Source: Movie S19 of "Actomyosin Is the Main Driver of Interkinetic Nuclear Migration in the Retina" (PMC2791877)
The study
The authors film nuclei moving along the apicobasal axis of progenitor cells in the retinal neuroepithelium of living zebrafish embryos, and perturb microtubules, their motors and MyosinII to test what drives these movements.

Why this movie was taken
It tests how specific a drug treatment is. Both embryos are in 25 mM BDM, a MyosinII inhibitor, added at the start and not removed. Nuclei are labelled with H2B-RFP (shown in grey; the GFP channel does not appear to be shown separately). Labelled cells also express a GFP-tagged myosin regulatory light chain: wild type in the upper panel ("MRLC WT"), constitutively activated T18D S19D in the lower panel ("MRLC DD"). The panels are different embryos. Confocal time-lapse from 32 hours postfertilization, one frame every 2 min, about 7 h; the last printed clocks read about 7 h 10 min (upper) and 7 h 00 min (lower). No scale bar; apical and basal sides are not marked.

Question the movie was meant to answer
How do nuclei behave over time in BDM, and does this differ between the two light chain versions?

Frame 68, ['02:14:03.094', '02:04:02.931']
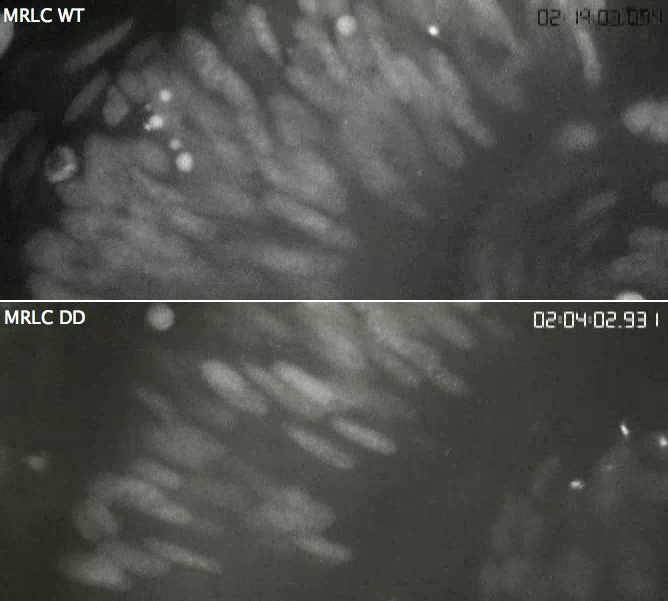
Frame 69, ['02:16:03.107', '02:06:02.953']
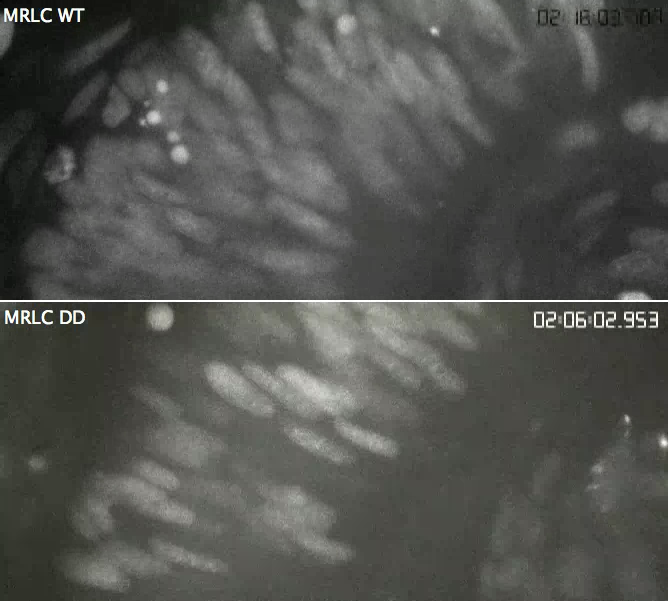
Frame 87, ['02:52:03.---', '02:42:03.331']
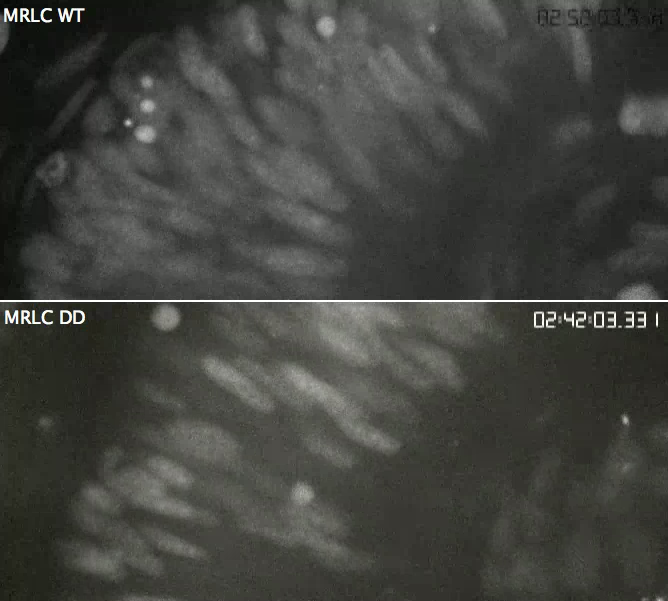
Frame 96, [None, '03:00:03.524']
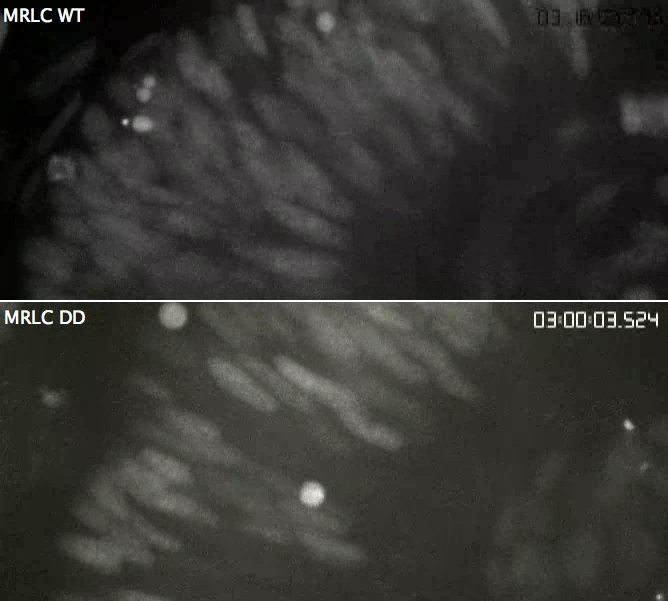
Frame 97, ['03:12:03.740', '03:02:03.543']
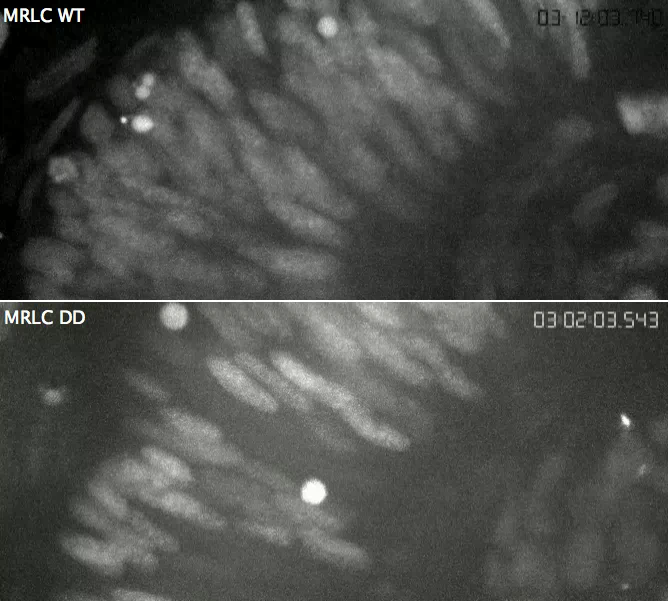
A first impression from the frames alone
Small nuclear movements decay with wild-type light chain but persist with DD. Seen and measured in the notes: both retinas begin near a tenth of a nuclear length per 10 min. Wild-type nuclei fall to about 4-6%, while DD nuclei remain at about 7-10% without any sustained apical run. Inference: active light chain may preserve interphase rearrangement in BDM, separate from rescue of pre-mitotic migration. Weaker DD signal, sparser labelling and focus drift could raise the DD value.

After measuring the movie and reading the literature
Active myosin keeps nuclei jostling despite BDM
With a myosin-blocking drug present, nuclei in one fish retina making normal myosin light chain slow to about half their early jostling, while nuclei in one retina making an always-active light chain keep moving for about 7 hours, a difference the source paper itself states in this movie's legend and plots in Figure 7.

Nuclei in the retinal neuroepithelium spend most of the cell cycle jostling back and forth, and the source paper asks whether MyosinII powers this. Movie S19 tests whether BDM acts through MyosinII by giving cells extra wild-type or constitutively active (DD) light chain. The first reader saw wild-type nuclei slow while DD nuclei kept moving.

The movie has one embryo per condition, and no other movie repeats it, so cause cannot be tested here. What can be checked holds. Chained tracking was discarded because a static scene gave as much motion as the data. Direct matching has a floor near 0.1 px and detects, but under-reads, injected motion. Apicobasal displacement over 12 min fell in wild type from 4.2 px in the first hour to 2.05 px after 4 h, while DD stayed between 4.7 and 5.8 px. From frame 60, DD exceeded wild type in 24 of 25 windows, also after scaling to nuclear length; over the whole movie, in 29 of 34 scaled windows. The first window is similar in both, and the panels separate by about frame 25.

Added DD noise does not speed up wild type. Overlaying DD layers to imitate crowded labelling does not slow DD, though full wild-type density was not reached. Neighbours do not move together and successive DD steps are barely anticorrelated, so shared focus wobble is not the main source.

Against the reading, the contrast weakens at longer lags: 1.2-fold at 60 min and 1.1-fold at 120 min with overlapping intervals, and none at 60 min with a narrower search. Censored large movements and tissue stretch may explain this, but were not separated.

The best explanation is partial rescue of MyosinII-dependent stochastic movement as BDM takes hold. This is the paper's own conclusion. The legend of S19 says DD nuclei keep moving throughout while wild-type nuclei almost stop. Figure 7D,E plots it, with 30-min MSDs of roughly 3 and 8 square micrometres, from four embryos each. Drug-treated embryos are analysed only after 120 min, and Figure S4 shows the actin marker becoming more diffuse with longer BDM.

The reader's further claims are not established. 'No sustained apical run' is unconfirmed: an automatic screen gave 7 candidates in 406 DD pairs and 1 in 870 wild-type pairs, none validated. Rescue of interphase movement separate from pre-mitotic migration therefore remains open.

The finding is real and already reported; only the explicit time course is unplotted.

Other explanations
1) Photon noise or bleaching in dim DD: rejected as main cause, <5%.
2) Focus wobble or field shifts in DD (up to about 3 px) and nuclei crossing the plane: about 10%. For: contrast shrinks with lag. Against: neighbour correlation 0.00, step correlation -0.08. Single-nucleus movement out of plane cannot be tested in 2D.
3) Sparse versus dense labelling: unlikely main cause; overlapping DD layers did not lower the DD reading, though WT seed density was not reached, and WT falls with time at constant labelling.
4) Embryo difference in BDM penetration, stage or health (dying cells in both panels): not excludable with one embryo each; less likely given the paper's 4 and 4.
5) Fewer divisions and so fewer neighbour nudges in WT: possible, compatible with the main explanation, untested.

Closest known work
PMC2791877 (source, opened): same movie, same statement; pools times after 120 min and does not plot the decay. What is left as new is only that explicit time course.
PMC7538155 (opened in passages): stochastic G1/S movement in the same tissue treated as diffusion with crowding; cites Leung et al. 2011 for slowing of stochastic movement when the cell cycle is blocked; does not report MRLC DD with BDM in the passages read. Leung et al. 2011 was not found and not read.
PMC10609122 (abstract opening only, not opened): vinculin and IKNM, different perturbation.

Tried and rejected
Chained frame-to-frame tracking showed the same trend but its static floor (2.2-3.8 px at 10 min) equalled the signal; discarded. First direct-matching script gave no output; one control run crashed on NaNs and was rerun. The +/-12 px search truncated long displacements and was widened. S1 was unusable for the tracker (few nuclei, painted colours), and automatic colour centroids jumped between objects.

